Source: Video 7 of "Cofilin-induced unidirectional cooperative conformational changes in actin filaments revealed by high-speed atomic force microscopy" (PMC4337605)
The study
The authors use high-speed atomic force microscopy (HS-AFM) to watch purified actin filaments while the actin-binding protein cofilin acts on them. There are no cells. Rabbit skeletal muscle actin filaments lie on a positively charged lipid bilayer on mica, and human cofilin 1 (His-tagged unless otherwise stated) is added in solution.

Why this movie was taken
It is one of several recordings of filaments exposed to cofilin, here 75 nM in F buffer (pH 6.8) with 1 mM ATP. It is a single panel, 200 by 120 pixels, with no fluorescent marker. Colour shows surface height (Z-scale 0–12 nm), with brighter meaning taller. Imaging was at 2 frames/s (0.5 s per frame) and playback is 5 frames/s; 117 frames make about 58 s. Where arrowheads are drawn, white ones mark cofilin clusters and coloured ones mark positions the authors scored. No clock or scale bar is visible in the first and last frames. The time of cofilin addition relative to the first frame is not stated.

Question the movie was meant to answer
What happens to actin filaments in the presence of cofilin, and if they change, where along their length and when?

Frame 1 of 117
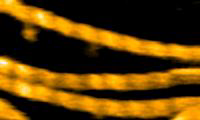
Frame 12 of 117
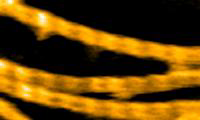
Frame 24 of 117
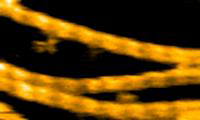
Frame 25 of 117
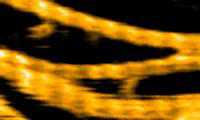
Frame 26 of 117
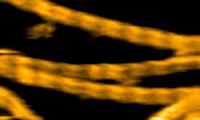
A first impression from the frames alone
The filament breaks at a boundary that was already visible at the start and had not moved for about 41 s. Seen: two tall, closely spaced crossovers and an abrupt step down beside them are present in frames 1, 26 and 76. The filament notches at that step in frame 84, and its arms are out of line by frame 87. The pair does not lengthen first. The boundary also survives the sample or scan jump at frames 25-26 and more than 80 earlier scans. Established: cofilin shortens the helix and makes it taller, and severing is linked to strain between decorated and bare actin. Inference: a small static cluster is enough, and severing is a slow chance event at an old boundary. Surviving the jump argues mildly against one scan simply breaking a fragile site. The marked cut lies in the low region about half a crossover spacing beyond the nearest cluster peak, so it could be slightly outside the decorated stretch rather than exactly at its last cofilin.

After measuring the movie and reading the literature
Actin breaks beside an old, unchanging cofilin patch
In one filament, a short cofilin patch kept its size for about 41 seconds before the filament snapped just outside its edge; a second filament measured the same way did not stay equally unchanged, so this is a single case of known breakage at cofilin edges.

Cofilin binds actin in short clusters that make the filament taller and more tightly twisted, and filaments tend to break near cluster edges. The first reader claimed that here the edge existed from the start, did not move for about 41 s, and then gave way.

What could not be tested comes first. There is no tip-force series, no record before frame 1, no polarity marker, and no set of timed clusters. So the cause of the break, and whether it is a chance event, are untested.

What is seen is one event. Over 83 intact frames the two tall crossovers stay 18-19 px apart, the tall region does not widen (32.8 to 31.6 px), and the edges shift together, as drift would do. The jump at frames 25-26 leaves the pair in place. A similar trace on Video 3 shows crossovers rising one after another, so growth is visible when present. The filament is notched in frame 84 and out of line by frame 85. The mark lies about 2 px outside the cluster edge, a third of a half helix from the tall peak. Small departures from stasis exist: the right-hand half helix shortens by about 2 px, mostly early, and the height excess fluctuates, dipping in frames 81-82.

The repeat is weaker than it first looked. In Video 6 a two-peak cluster is present for about 60 s before the filament breaks beside it. Finer measurement shows its spacing dropping from 19.5 to about 16.5 px in frames 100-120, before the cut near frame 130. So an unchanged cluster before the cut holds in 1 of 2 timed events; a cluster that was already there holds in 2 of 2. Clips in Videos 9 and 10 are too short to time. No severing is reported at 0 or 10 nM cofilin.

The claim I keep is narrow: in this filament, visible growth was not needed just before the cut. A slow chance break at an existing edge is the likeliest account, supported by many-cluster fluorescence data with single-exponential severing, but a small unseen cofilin or twist change, or a tip tap at a weakened site, remains possible. The paper's Figure 6B already shows this filament at 0, 41.5 and 42 s with the same marks, and its text places cuts near, not necessarily at, boundaries. Only the no-growth measurement is added. Novelty and interest are low.

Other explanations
Probabilities overlap, as several may contribute.
1. Undetected cofilin binding, loss or small twist change at the edge triggers the cut: 25%. For: the paper's vacant-site idea; the pair spacing shift before the cut in Video 6; the brief dip in brightness excess in frames 81-82 here, though arrowheads are drawn there. Against: no edge movement or lasting change in frames 68-83.
2. Tip or scan breaks an already weakened site: 15%. For: the tip taps each scan, and no force series exists. Against: more than 80 scans and the jump survived, neighbours intact, about 2 nm amplitude with set point above 0.9.
3. Stored bending or contact stress: 10%. For: curved, touching filament and an abrupt slide of about 32 nm. Against: the bridge blob (frames 10-52) had gone and was not at the cut.
4. Visible half-helix growth triggers this cut: under 3%; excluded by a check, with a working positive control.
5. Scan or crossing artefact: under 3%; arms stay out of line to frame 117.

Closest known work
Nearest: PMC4337605, the source (opened): same filament, same cut site and same time in Figure 6B. Left as new: only the numerical check that the pair did not grow in one event.
PMC10949937 (opened, passages): fluorescence; single-exponential severing of many clusters, 2.1e-3 per s; cites severing four times more frequent on the pointed side. Same kinetics idea, lower resolution.
PMC11296705 (opened, passages): HS-AFM; proposes severing at or near the boundary if the shortened bare zone is not promptly filled; small transient clusters on a 25% DPTAP membrane. Close in idea, different recordings.
PMC7961102 (opened, passages): simulated fast (pointed) and slow (barbed) severing boundaries. Same concept, no imaging.
Suarez 2011, Gressin 2015 and Wioland 2017: known only as cited there, not opened.

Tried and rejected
First kymograph jumped to the lower filament and into arrowheads; redone with the upper edge traced and arrows masked. Leftward boundary motion tested as growth and rejected: both edges move together. Video 6 was first taken as a clean repeat; re-measuring it with narrower bins showed a real-looking spacing drop in frames 100-120, so that claim is withdrawn. Whether that drop is cofilin exchange, filament movement after other cuts or scan distortion was not settled. The 47-70 spacing in the main movie failed late (nan) and Video 6 frames 121-125 are too scattered (±2.3) to use. The end of the left arm after the cut could not be measured because the pieces overlap.

